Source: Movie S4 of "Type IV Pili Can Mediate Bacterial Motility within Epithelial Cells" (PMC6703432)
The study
The authors infect cultured human corneal epithelial cells with P. aeruginosa strain PAO1 or mutants with motility defects, kill extracellular bacteria with the antibiotic amikacin from 3 h after inoculation, and follow the intracellular bacteria by live wide-field imaging.

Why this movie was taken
P. aeruginosa swims with a single polar flagellum, so wild type is compared with two swimming mutants. Top left: PAO1 (wild type). Top right: fliC::Tn (flagellin mutant). Bottom left: flhA::Tn (flagellum assembly mutant). Bottom right is empty (black). Grey is DIC, showing the host cells. Green is GFP from the reporter plasmid pJNE05, which reports type III secretion system (T3SS) expression and is used here as a marker of intracellular bacteria. ×40 magnification, one frame every 15 min; the caption gives 4 to 10 h after inoculation, and the printed clock (h:min) runs from 04:00 to 09:45. Scale bars 20 µm.

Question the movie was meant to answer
Does the green signal appear in each strain, how is it distributed within host cells over time, and do the flagellum mutants differ from wild type?

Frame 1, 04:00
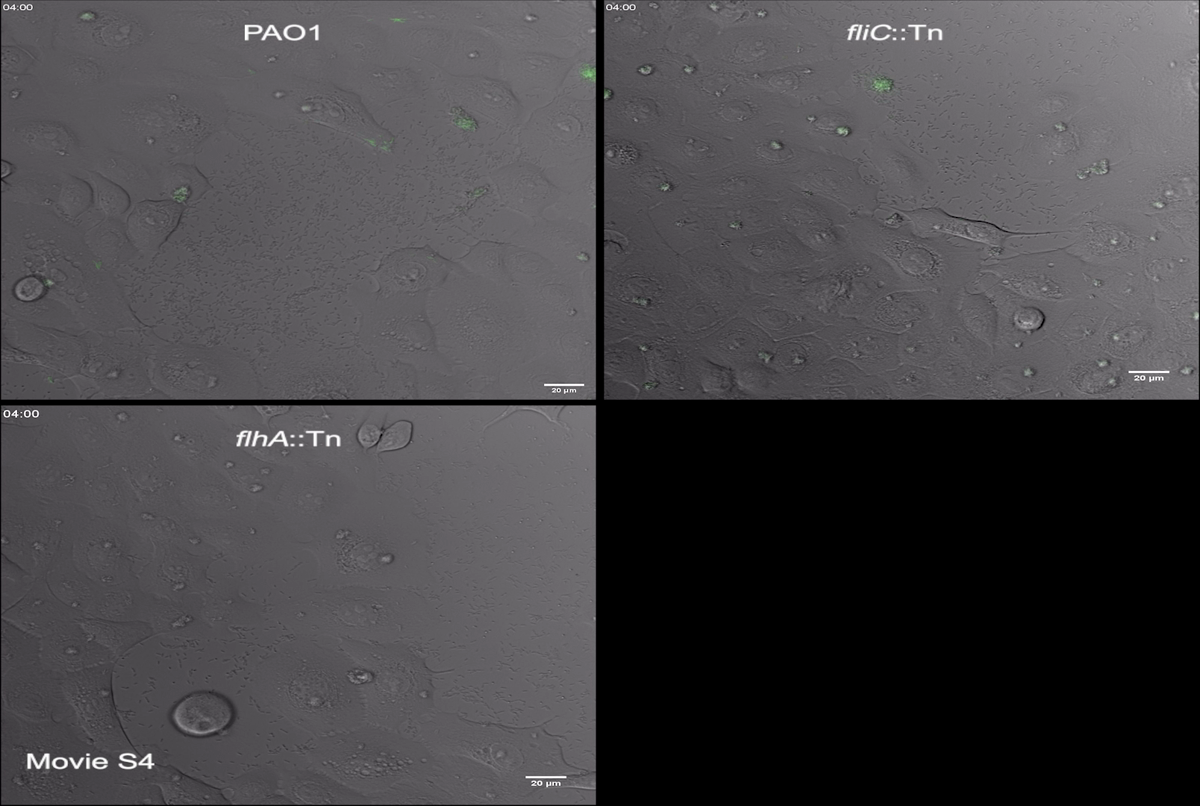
Corneal epithelial cells have taken up *P. aeruginosa*, and amikacin, which does not readily enter host cells, has been present for an hour to kill the bacteria left outside. From other work, PAO1 uses its T3SS needle to inject effectors, including ExoS, which helps bacteria leave vacuoles and multiply in the cytoplasm [PMC8853526]. The pJNE05 GFP reports that T3SS genes are on; bacteria with the system off stay in vacuoles [PMC9765609], so some may be inside cells yet unseen.

The mutants ask what the flagellum contributes. Without flagellin (*fliC*) or the flagellar export gate (*flhA*), bacteria cannot swim, which probably lowers contact and entry. Whether they also fail to spread once inside is the open question; pilus-driven twitching should remain.

At 4 h most host cells are still flat and attached, with only a few rounded. In PAO1, one elongated cell holds short GFP rods at its tip and a few other cells hold one or two, so T3SS-on intracellular bacteria are a small minority. The more conspicuous GFP clumps mostly lie on bare substrate or at cell margins, and are probably extracellular aggregates that made GFP earlier. Most rods on the substrate lack GFP. In *fliC*, the brightest clump also lies outside the cells and the rest is on rounded debris, so it shows that flagellin is not needed to switch on the reporter, but not yet that it is on inside cells. The *flhA* field shows no clear GFP although rods are plentiful around its cells, so later induction or poorer entry is more likely than a lack of bacteria.

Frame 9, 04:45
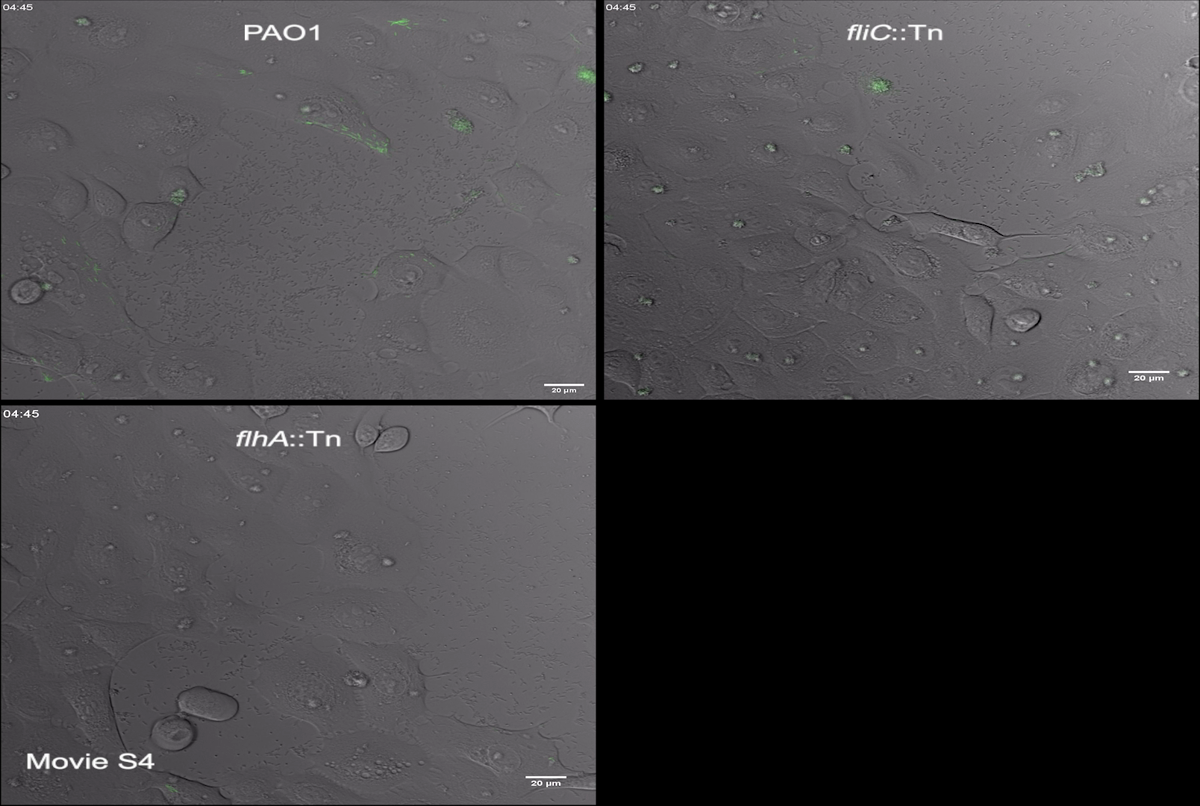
In PAO1, T3SS-on bacteria now occupy much more of one host cell. GFP confined mainly to one end of an elongated cell at 04:00 extends along its side by 04:30, over tens of micrometres. Division alone would probably not cover that distance so fast; bacteria may have moved through the cytoplasm, or bacteria already lying there may have switched the reporter on. Frames 15 min apart cannot separate these. The compact clumps on the substrate and at cell margins do not change, as expected if amikacin has stopped them, while faint new signal in a few host cells shows that induction is staggered.

Non-swimming bacteria also begin to report from inside cells. In *fliC*, a handful of separate faint rods are scattered across a flat cell beside the bright clump by 04:45, and a faint line appears along the margin of a slender cell; the first rods are already apart rather than clustered, so bacteria probably spread before the reporter became visible, or entered separately. In *flhA*, a faint patch grows in a cell at the lower edge from about 04:15 and a few rods light up in another cell, so induction is late rather than absent.

The large rounded *flhA* host cell was mitotic, not dying: it split by 04:15, and its daughters bulged irregularly, then smoothed by 04:45. Host cells there can still divide.

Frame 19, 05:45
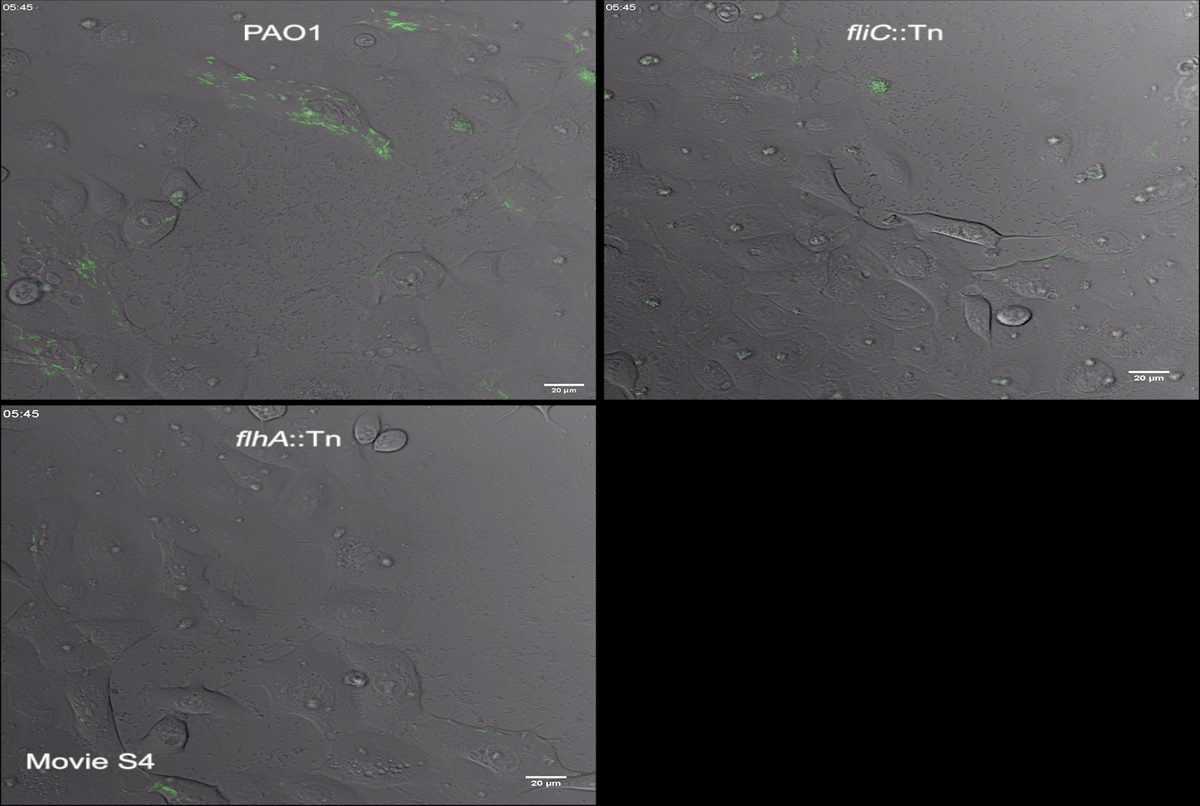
In PAO1, T3SS-on bacteria now spread as separate rods through most of the elongated host cell. They surround but spare the nucleus and reach far into thin cytoplasm on its other side, which fits bacteria free in the cytosol rather than packed in one vacuole. GFP in this cell rises about sixfold in the hour. That hour allows perhaps two divisions, so growth probably combines with movement and new reporter induction. Other host cells follow the same course, staggered in time, and one beside a compact, unchanged cluster gains its own rods. Heavily occupied cells remain flat and attached.

Both mutants now switch on T3SS in more host cells. In *fliC*, the scattered rods in the flat cell brighten, and new rods appear along the slender cell's margin and in cells at two field edges. In *flhA*, the lower-edge patch brightens, and from about 05:15 rods light up in several well-separated cells, including a granular one and one where they line the free margin. This is staggered induction in independent hosts, with rods dispersed from early on. Swimming therefore looks dispensable for scattered intracellular signal, though both mutants lag PAO1 in extent. The *flhA* daughter cells are respreading after mitosis.

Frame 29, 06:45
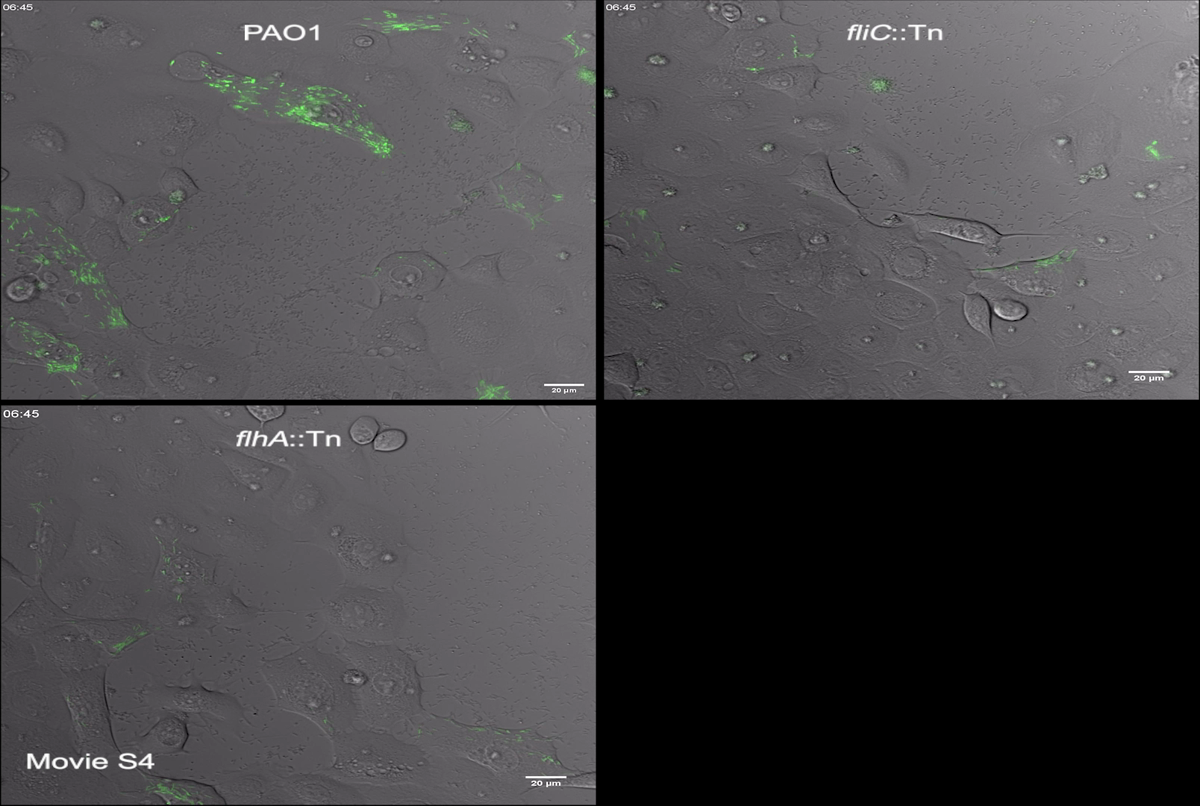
In PAO1, T3SS-on bacteria are filling host cells that had only scattered rods an hour ago. The broad cell and its neighbour both gain many rods, nearly a fourfold rise in GFP in the broad cell, and rods crowd toward the cell tips while still sparing the nuclei, as expected if bacteria multiply and disperse in cytosol. The most heavily occupied cell pulls back its far end and raises a large rounded bleb there from 06:15, with only a few rods at its rim and base. In other work ExoS drives blebs that bacteria enter and that differ from apoptotic blebs [PMC8853526], so this is probably an early effector response, though general injury could look similar. Another PAO1-field cell, without clear GFP of its own, fills with bright vesicles from 06:15, so host stress is not limited to visibly occupied cells.

Both mutants now repeat dispersal without swimming. *fliC* rods brighten along the margin of the slender cell and scatter in another; *flhA* rods become clearer in the granular cell, line one side of a triangular cell, and grow in number in the lower-edge cell. Growth, twitching or staggered induction could account for this, and the signal remains sparser than in PAO1. The *flhA* daughter cells stay spread.

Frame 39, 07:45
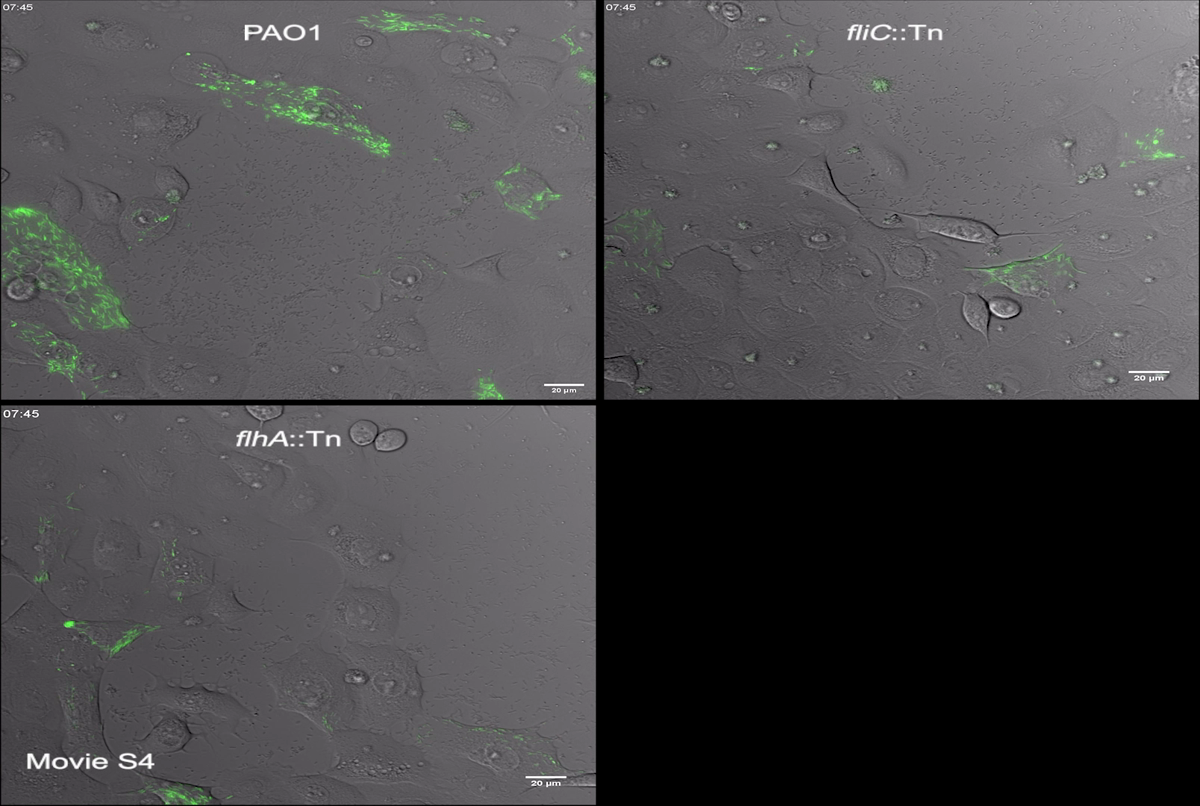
In PAO1, T3SS-on bacteria are filling a second host cell, while the first is near a plateau. The broad cell goes from separated rods to a dense, nearly continuous population over the hour, and its GFP rises about threefold. The rise is steady and within the same outline, so multiplication in the cytosol, with further reporter induction, explains it better than fresh invasion. The elongated cell gains little, perhaps because space or nutrients limit growth. Its bleb persists and broadens, with rods reaching into its base, which suggests a stable bulge still joined to the cytoplasm rather than a brief one that burst. Another infected cell draws in as its rods brighten around its edge, probably early injury. The vesicle-filled cell without clear GFP swells into large blebs from about 07:15.

The *fliC* mutant now clearly disperses: rods once restricted to one margin of the slender cell spread across its body, and a compact patch elsewhere breaks into scattered rods. In *flhA*, rods extend along two cells, and in the triangular cell, whose long side is already lined with rods, a very bright focus builds in the opposite narrow corner from about 07:15. Swimming is therefore not required for intracellular spread, though fewer bacteria occupy mutant-infected cells.

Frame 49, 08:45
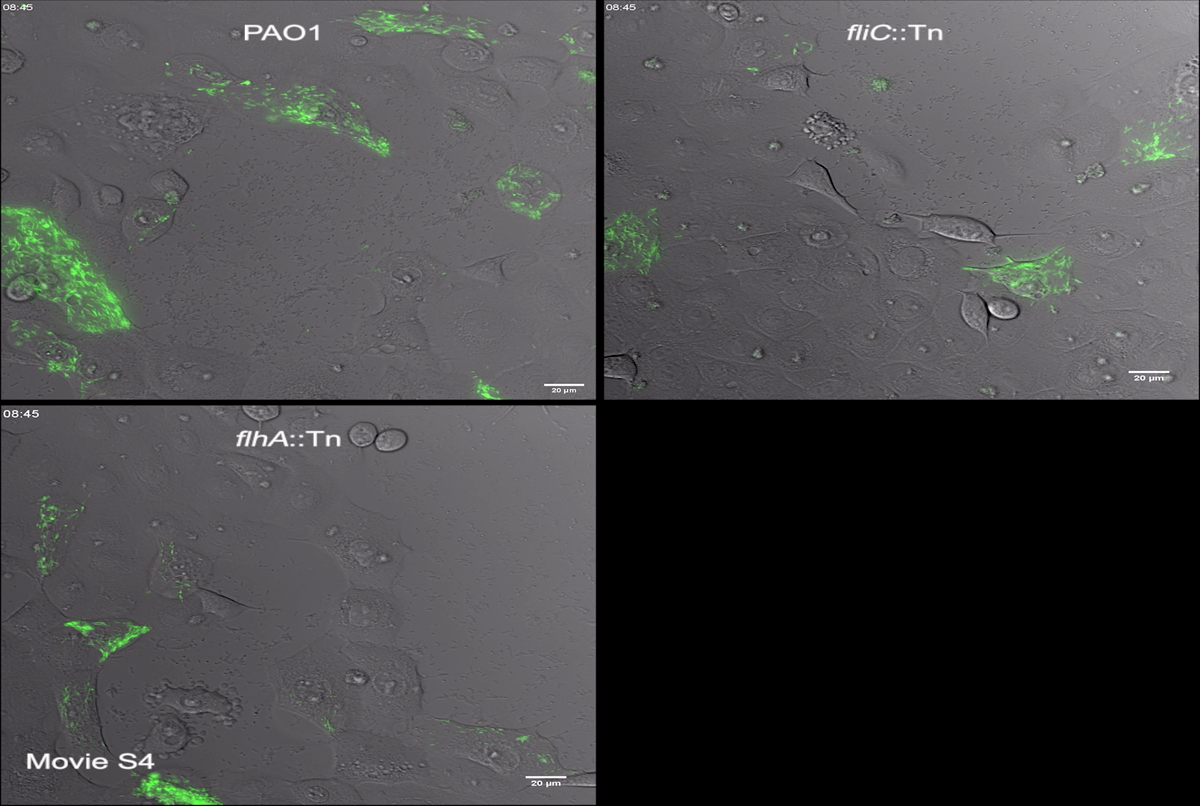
In all three strains, T3SS-on bacteria keep multiplying inside occupied host cells. The broad PAO1 cell packs more densely within a nearly fixed outline, with GFP up about 2.6-fold but slowing after 08:30, so the host still contains a large bacterial load as it nears capacity. The elongated PAO1 cell holds its plateau with its bleb still in place, and the smaller infected cell rounds up. Single GFP-positive rods appear briefly on the bare substrate, possibly escapees, though their source is not visible.

The mutants narrow the gap. The *fliC* slender cell fills, with GFP up about fourfold, while rods in another cell become denser within a smaller area, probably as that host contracts. In *flhA*, the lower-edge cell shows the steepest rise, about fivefold, and its edge bulges from 08:15. The bright focus in the triangular cell broadens by 08:00–08:15; because free rods already lined that cell, crowding in a narrow corner followed by growth explains it better than release from a vacuole.

Host cells without visible GFP are injured too. Both *flhA* daughter cells break out in peripheral blebs, one from 08:00 and the other by 08:15. A *fliC*-field cell breaks into clustered blebs from 08:00, resembling apoptosis, and a PAO1-field cell turns coarsely granular. T3SS-off bacteria, earlier injury or general stress could explain these, so blebbing alone is weak evidence for ExoS.

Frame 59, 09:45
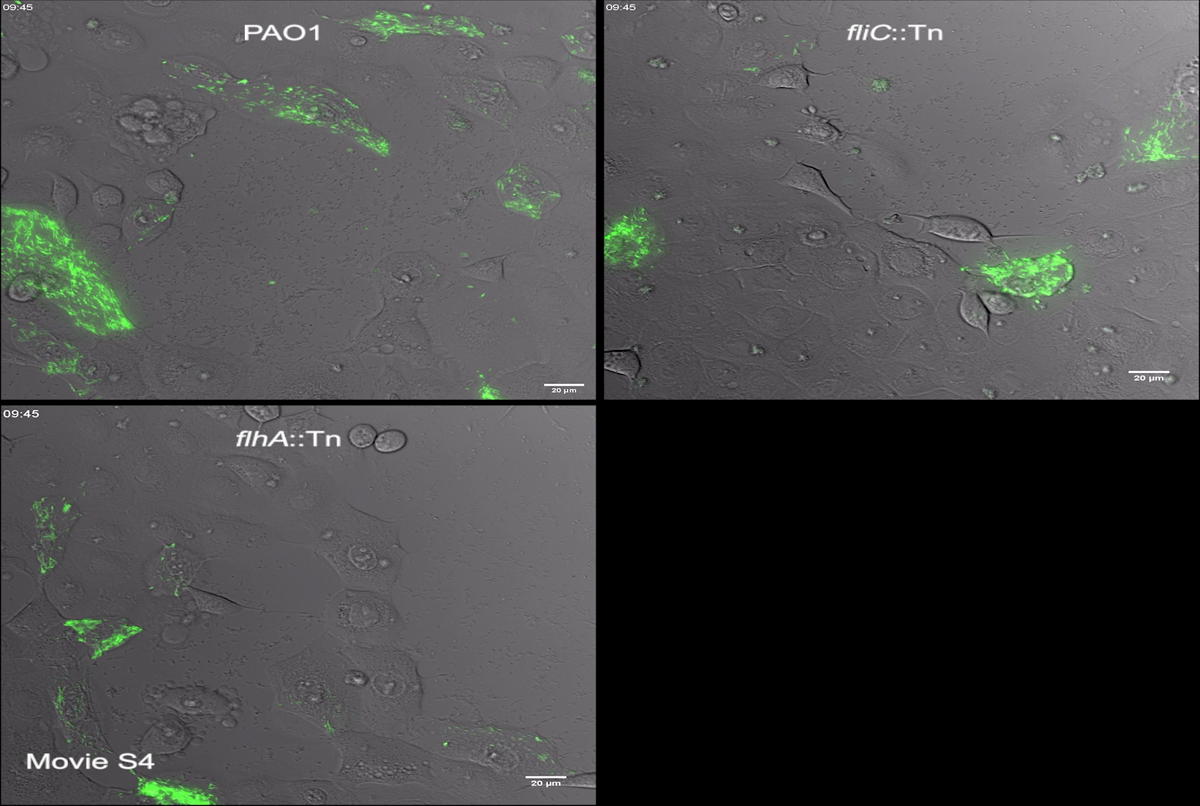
T3SS-on populations have now reached a plateau in PAO1 and *flhA* but are still growing in *fliC*, where hosts also contract. Total GFP rises only about 10% in PAO1 and 20% in *flhA* over the hour, but more than doubles in *fliC*. The filled *fliC* cell pulls in between 09:15 and 09:45, one end rounds, and its rods become bright and crowded, with a few left just outside the new outline. A *fliC* cell at the field's edge contracts similarly. Compaction would raise local brightness but not the summed GFP, so more bacteria, brighter reporter or both must contribute. An occupied *fliC* cell at the opposite edge keeps gaining rods without contracting.

In PAO1, the broad cell stays densely packed and attached and the small rounded cell keeps its signal. The elongated cell loses nearly a fifth of its GFP, so some bacteria may be dying, leaving or switching T3SS down, while its bleb remains. A further PAO1 cell shows scattered faint GFP by 09:30–09:45, so new hosts can still light up late. In *flhA*, the filled triangular and lower-edge cells persist, but other hosts gain little.

The *fliC*-field cell without GFP loses most of its blebs and stays as a contracted, attached body, and the granular PAO1-field cell swells into large blebs. Neither injury can be tied to visible T3SS-on bacteria.

Overall, all three strains switch on T3SS and disperse inside cells, so swimming is dispensable here. PAO1's earlier, wider occupancy may reflect better delivery, but single fields cannot establish that.

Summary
*P. aeruginosa* enters corneal epithelial cells, where amikacin penetrates poorly, and some intracellular bacteria switch on the T3SS. In other work, T3SS effectors help bacteria leave vacuoles and multiply in the cytosol [PMC8853526]. At 04:00, a few PAO1 host cells hold GFP rods; the brightest clumps in PAO1 and *fliC* lie mainly outside cells, and *flhA* shows none. By 04:45, a few scattered rods report inside both mutants' hosts. By 05:45, PAO1 rods run through an elongated host cell around its nucleus. That cell raises a bleb from 06:15 that lasts to the end. From 06:45 to 08:45, rods fill the broad PAO1 cell (GFP about threefold up in its fastest hours), the slender *fliC* cell, and a triangular and a lower-edge *flhA* cell. By 09:45, PAO1 and *flhA* have nearly plateaued, while *fliC* GFP has still more than doubled in the last hour as two hosts contract. Growth, movement and staggered reporter induction probably all contribute.

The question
The movie largely answers this. GFP appears inside host cells in all three strains (PAO1 by 04:00, both mutants by 04:45). It starts as a few rods, then disperses through the cytoplasm of occupied cells in PAO1 (05:45, 06:45), *fliC* (07:45, 08:45) and *flhA* (05:45, 08:45). Swimming is therefore not required for T3SS expression or intracellular dispersal. In the same study's Movie S2, by contrast, pilus (*pilA*, *pilT*) mutants grow as packed masses, and other work attributes cytoplasmic spread to pilus-driven twitching and swimming to bacteria inside blebs [PMC8853526]. The mutants lag and fill fewer cells here, but the lag is not clearly a flagellum effect: the PAO1 field of Movie S2 shows no GFP at 04:00 and ends with less than either mutant here, while PAO1 in Movie S1 is far ahead. Uptake was not measured, and 15-minute intervals cannot themselves separate twitching from growth.

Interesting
1. Compact GFP clumps barely change from 04:00 to 09:45 while rods fill host cells. The bright *fliC* clump and two in PAO1 lie on bare substrate, so they are probably extracellular aggregates that made GFP before amikacin stopped them; another PAO1 clump at a cell's edge could be attached or vacuolar. The persistence and position are clear; viability is not. A membrane-impermeant dye for outside bacteria, LAMP1 and a viability stain would test this.

2. Host cells without clear GFP bleb or break down in all three fields (PAO1 from 06:15, *fliC* from 08:00, both respread *flhA* daughters from 08:00–08:15), while packed cells can stay attached. T3SS-off bacteria, earlier injury or general stress could explain this. I am confident of the mismatch, not its cause. In other work ExoS delays lytic death of the cells that bacteria occupy [PMC8853526], which may help explain the intact, packed cells. Constitutively fluorescent bacteria, membrane-integrity dyes and uninfected controls would help.

3. Bacterial load is very uneven: a few cells fill while neighbours stay GFP-negative, with no visible cell-to-cell transfer, although one PAO1 cell lights up only after 09:00. Early vacuole escape or host permissiveness may decide the outcome. I am moderately sure of the pattern. Tracking many cells with constitutive and T3SS reporters would test it.

